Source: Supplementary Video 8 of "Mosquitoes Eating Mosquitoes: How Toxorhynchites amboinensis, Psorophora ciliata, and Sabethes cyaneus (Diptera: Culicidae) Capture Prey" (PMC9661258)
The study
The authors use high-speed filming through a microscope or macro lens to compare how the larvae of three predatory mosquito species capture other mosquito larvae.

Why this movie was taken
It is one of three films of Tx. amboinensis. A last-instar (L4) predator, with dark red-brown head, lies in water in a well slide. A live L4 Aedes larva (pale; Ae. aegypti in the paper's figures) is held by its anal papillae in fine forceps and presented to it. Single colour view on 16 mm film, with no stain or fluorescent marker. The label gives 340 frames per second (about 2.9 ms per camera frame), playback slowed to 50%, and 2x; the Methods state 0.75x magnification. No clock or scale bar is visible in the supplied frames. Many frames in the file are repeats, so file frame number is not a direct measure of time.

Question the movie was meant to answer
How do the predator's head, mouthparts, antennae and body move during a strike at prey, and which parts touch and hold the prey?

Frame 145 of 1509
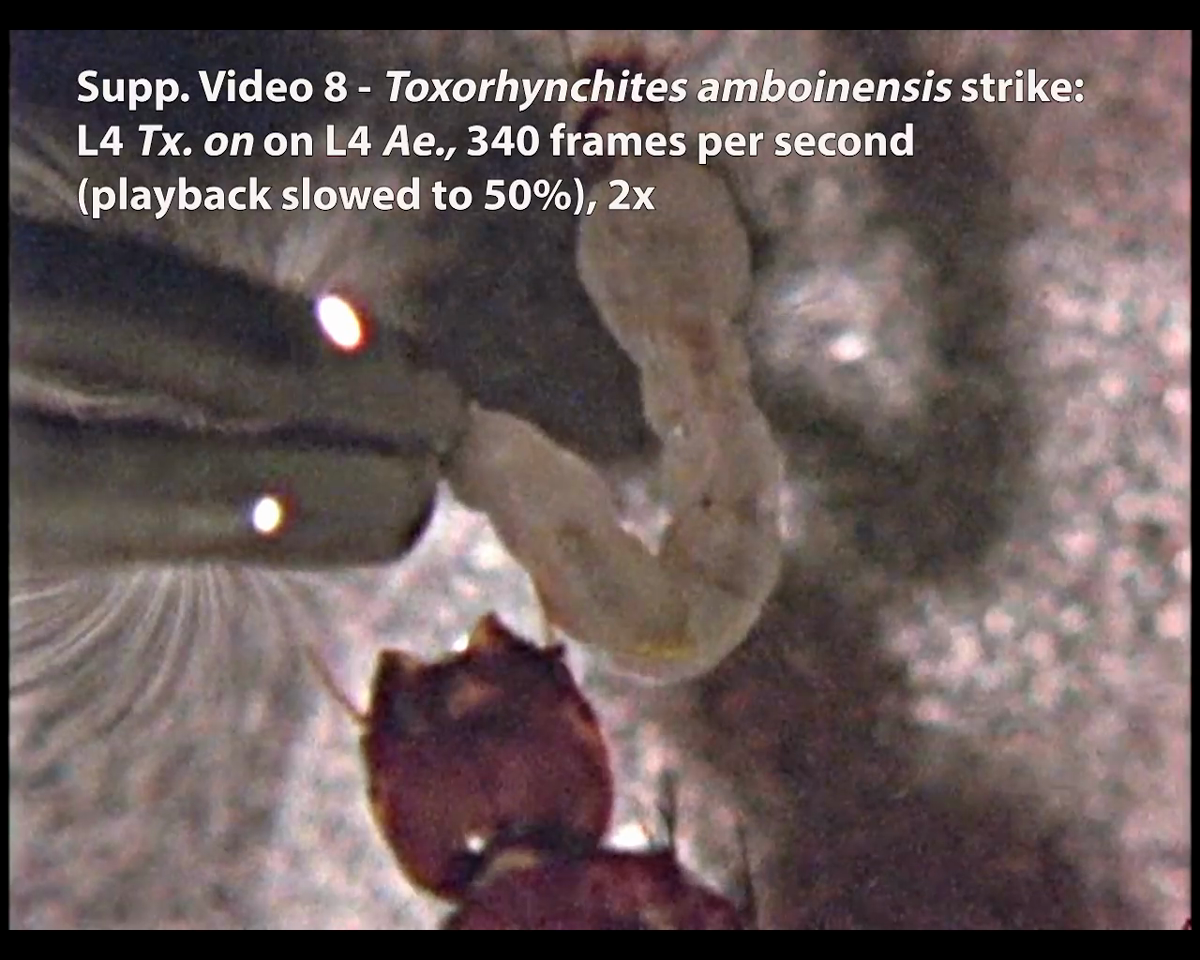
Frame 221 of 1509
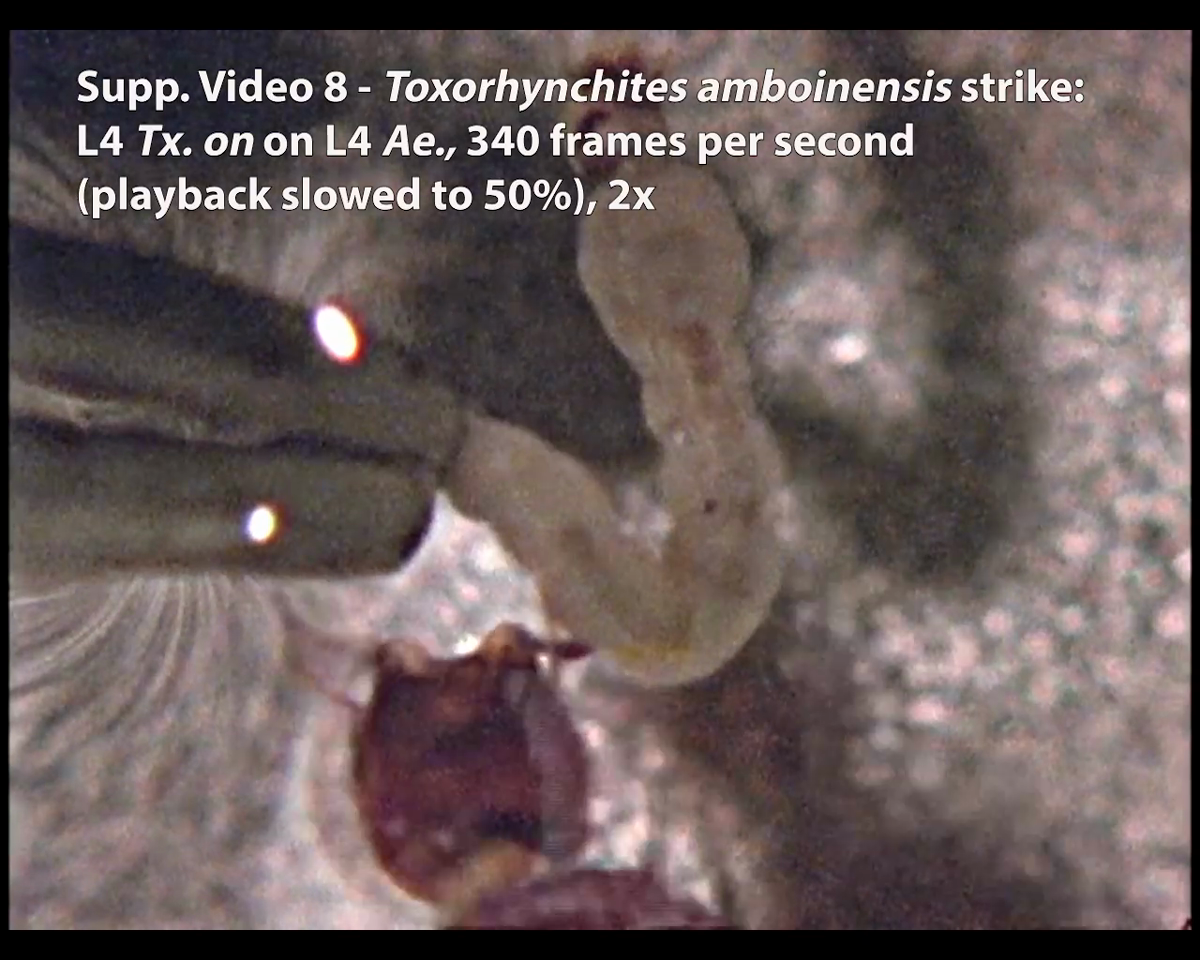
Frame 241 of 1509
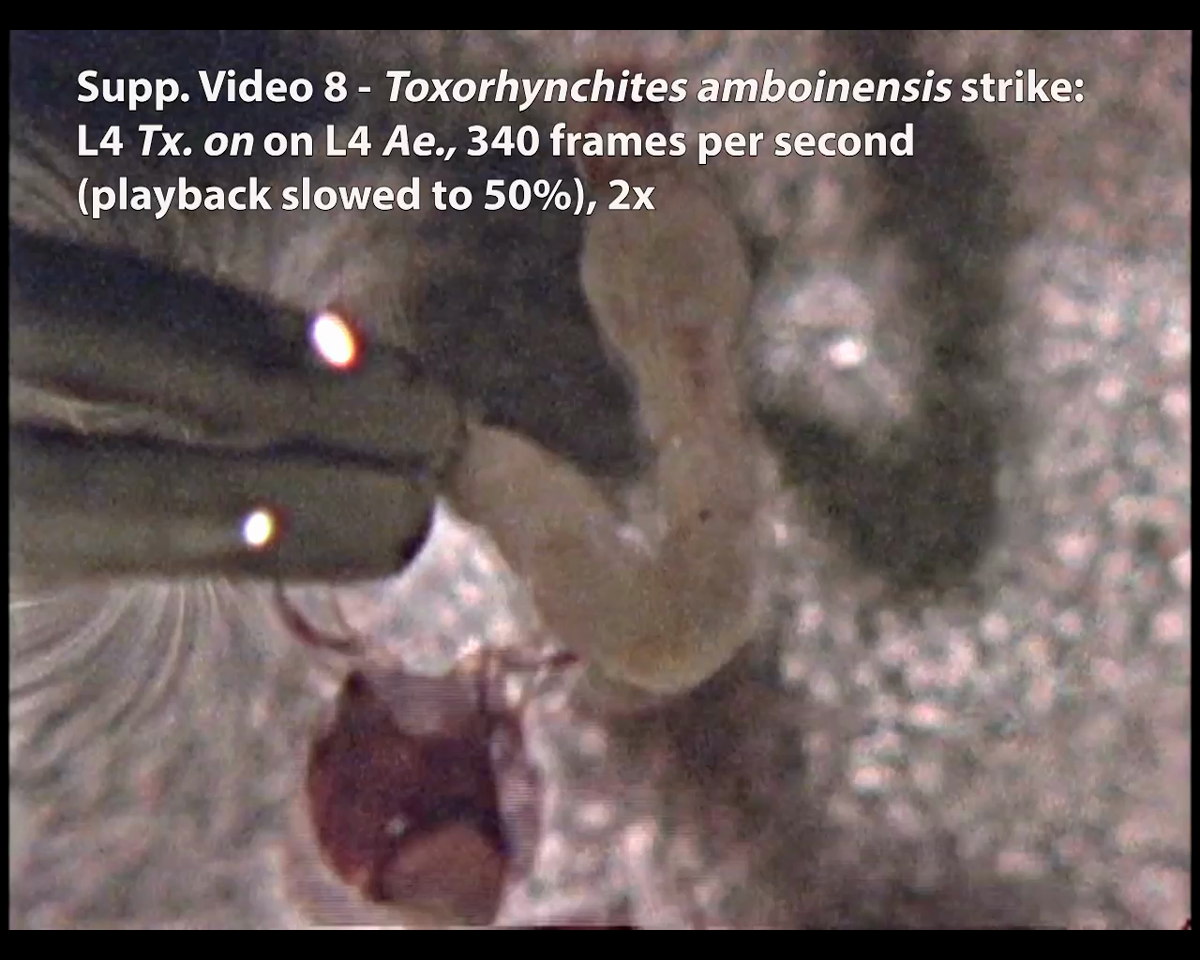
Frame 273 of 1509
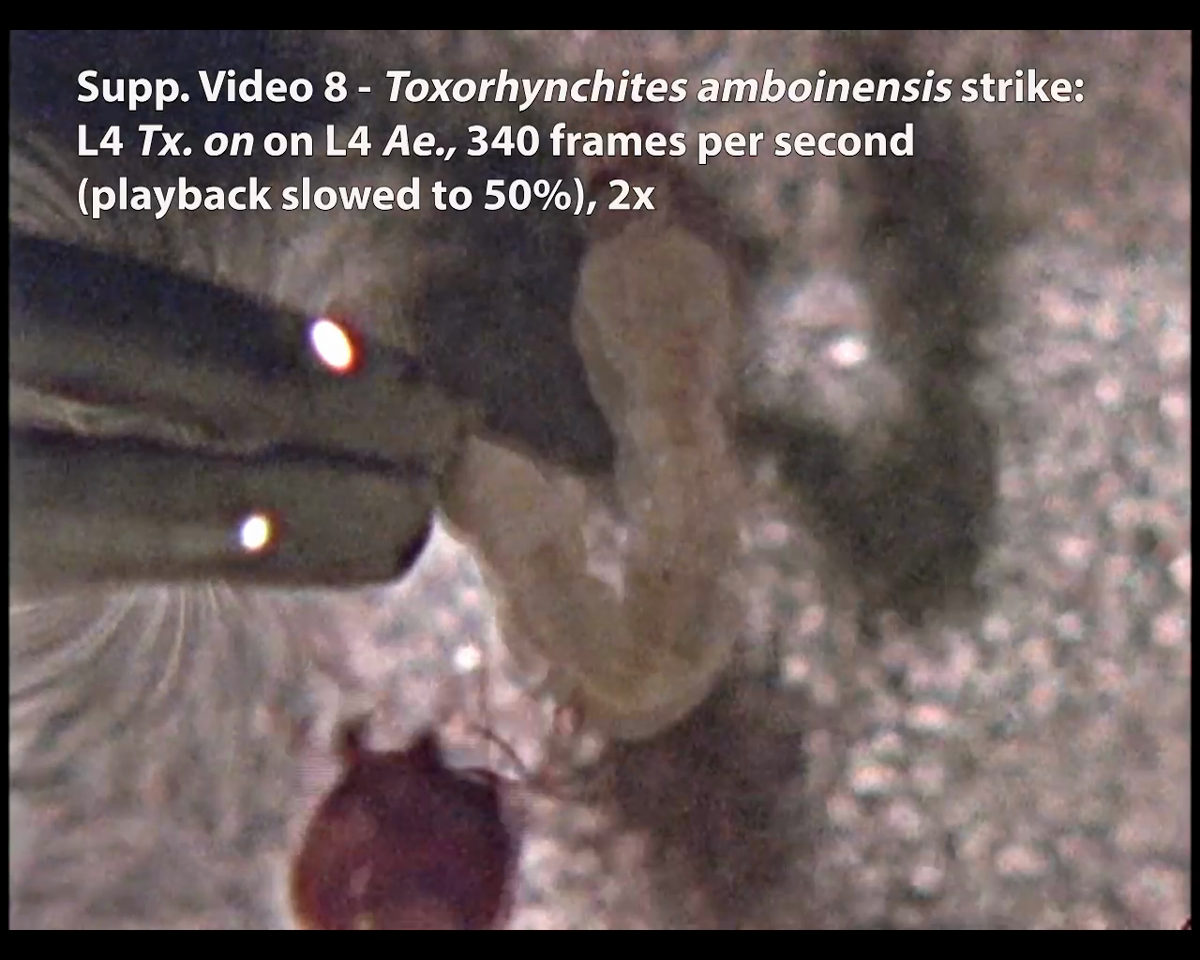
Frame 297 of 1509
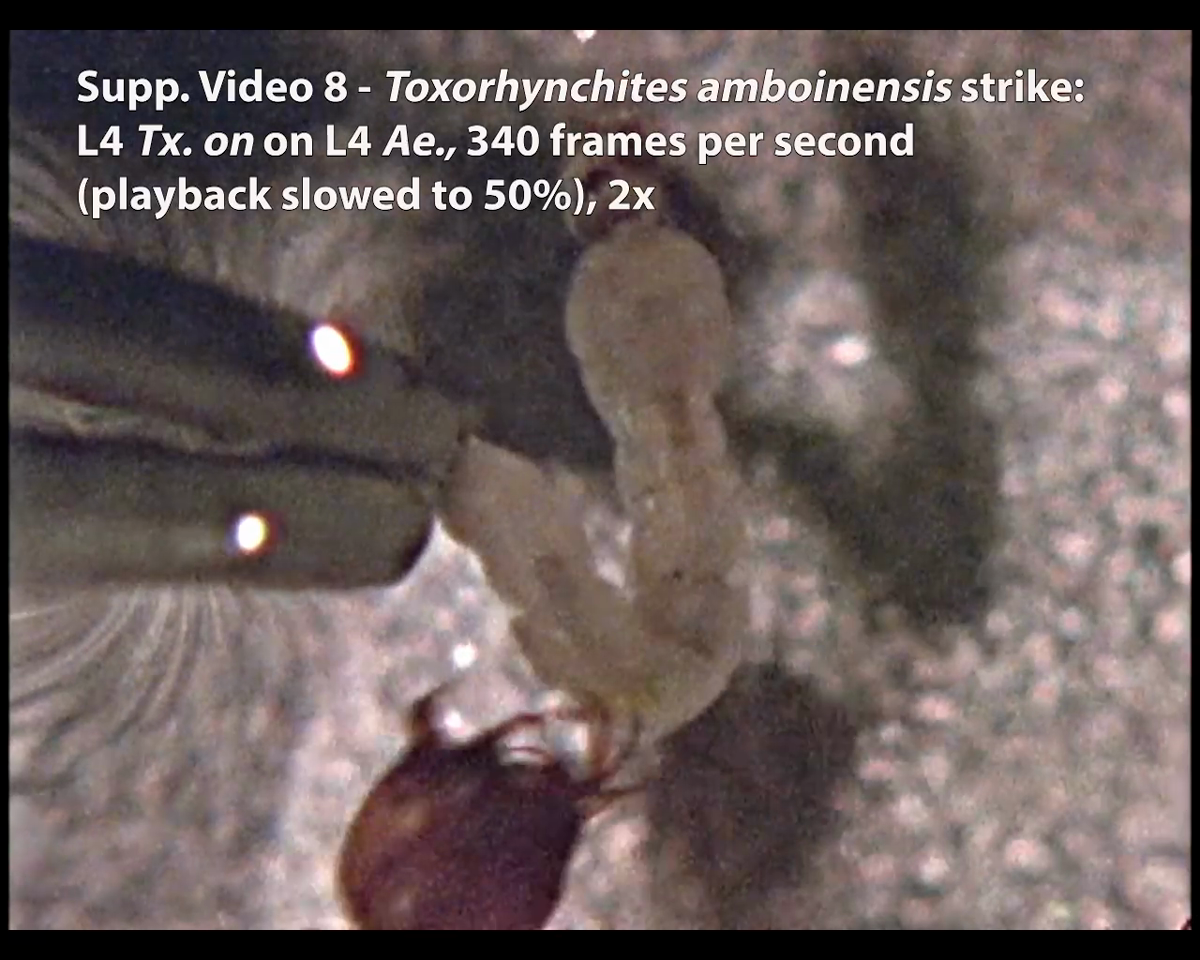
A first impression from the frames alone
Strike begins with a movement away from the prey, thorax leading and head following. Seen: as the grasping parts open, the thorax recedes out of view and pale neck shows at the rear of the capsule (216-259); then the head itself withdraws and shifts sideways before swinging in by 297. Known: a pressure-driven neck thrust is proposed for this genus. Inference: the retreat could be a preparatory swing, recoil of an unanchored body as the neck lengthens, or body contraction raising haemolymph pressure. A simple forward thrust does not predict a head retreat.

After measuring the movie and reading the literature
Predatory mosquito larva backs off before biting
In one of five filmed strikes (one of three by elephant-mosquito larvae), the predator, whose prey was already touching its head, backed its body and then its head away by about a third of a head width while opening its mouthparts, then turned and closed on the prey.

First, what counts against the claim. The head retreat occurs in one of five strikes examined, and in one of three by Tx. amboinensis. Its cause cannot be tested here: the abdomen is out of view, there is one camera, and no second Toxorhynchites strike begins with prey in contact. The one other contact-range strike, S9, by a different genus, goes straight forward.

In S8 itself the retreat is real. The larva begins with the prey against the right front corner of its head. As the brushes flip out, neck appears and the thorax slides toward the lower edge. The head then shifts sideways, drops back 50 px in one film exposure, and swings right onto the prey. The distance from head to prey contact region grows from 191 to 261 px, 0.3 of a head width, over three exposures, then shrinks to 168 px. If each clean pose is one 340-per-second exposure, as the repeat pattern suggests, that is about 9 ms of backing off. Much of the early growth is sideways, and prey movement accounts for part of the later downward travel; net of that, the backward step at P2>P3 is 31 px. Forceps and background move far less.

The head turns toward the prey throughout, about 60 degrees by best fit. So this is a swinging, re-aiming strike and not a straight wind-up followed by a straight thrust. Some tilt in depth is likely and unmeasured.

The thorax part of the claim is only partly repeated. S10 gives a clear but small backward step of 18 px; S7 about 15 px, soon partly undone; S6 is barely above its earlier drift; S9 shows none. These are weaker than my first tracking suggested. In the other strikes the head goes to the prey.

I favour body arching or shortening with neck extension, at about 50%. Passive recoil alone predicts head and thorax parting, whereas in S8 both go back. An active wind-up remains possible but unsupported by the other strikes.

The paper already reports arching, twisting, neck extension and abdominal constriction, and cites Linley (1990) for variants, which I could not read. It describes the head only as thrust toward prey, Fig. 7 draws a fixed body, and no figure shows S8. What remains new is one unremarked backward head movement at contact range. It does not contradict pressure-driven neck extension. The test is whole-body filming from two sides with prey distance varied.

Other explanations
1. Passive recoil (from the head thrust, or brushes pushing on the prey), about 25%. For: thorax moves first in S8; S10 thorax moves back 18 px in the exposure in which the head leaves; the right appendage reaches the prey at P1-P3. Against: neck recoil alone sends head and thorax opposite ways, but in S8 both go back; the prey moves toward, not away from, the predator at P2-P4; no recoil in S9.
2. Active preparatory wind-up that makes room for the brush basket, about 15%. For: coincides with brush spreading. Against: absent in 4 of 4 other strikes, including S9 with prey alongside; intent untested.
3. Tilt or depth change as the sole cause, about 7%. For: rear of the head comes into view; head width falls 237 to 222 px. Against: 50 px image travel in one exposure with good texture match (r=0.85). Depth cannot be measured in one view.
4. Withdrawal while pulling prey in, about 3%. Prey does follow at P2-P4, but the gap is still widening to P3.
5. Stage, forceps or film-gate motion: excluded as the cause.

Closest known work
Nearest opened: PMC9661258 (source). Same: body arching, head twisting, neck extension and abdominal constriction in Tx. amboinensis strikes. Left as new: that in one strike the head first moves away from contact-range prey. PMC6430396 (Chaoborus, opened): whole-larva rotation and head-thorax bending aim an opening basket, contact at about 14 ms; differs in family, and no backward head travel in the passages read. PMC5916278 and PMC7865395 (dragonfly larvae): listings only, not opened. Linley 1990, the fullest account of Toxorhynchites strike variants, could not be opened and may already describe it.

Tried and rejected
Colour-threshold head centroid in S8: spoiled by shadow and frame edge. Replaced by template matching with a null pair.
S7 head template: failed in both runs (first step jumps away from the head); S7 head travel rests on colour centroids and images.
S10 head template: failed (r=0.52, then stuck); S10 head advance rests on images and Fig. 6.
S10 thorax: my first figure of 36 px (r down to 0.62) fell to 18 px with step-by-step matching (r 0.77-0.98); I use 18.
S7 thorax: first figure of 20-30 px falls to about 15 px when projected on the direction away from the prey, with only one baseline step before movement.
S6 thorax: drifts 6-10 px per pose before the strike, 8-17 px in x during it; not counted as a repeat.
S9 thorax: moves up and slightly forward, not back; S9 speck match poor and unused.
Stage, forceps and film-gate motion rejected.

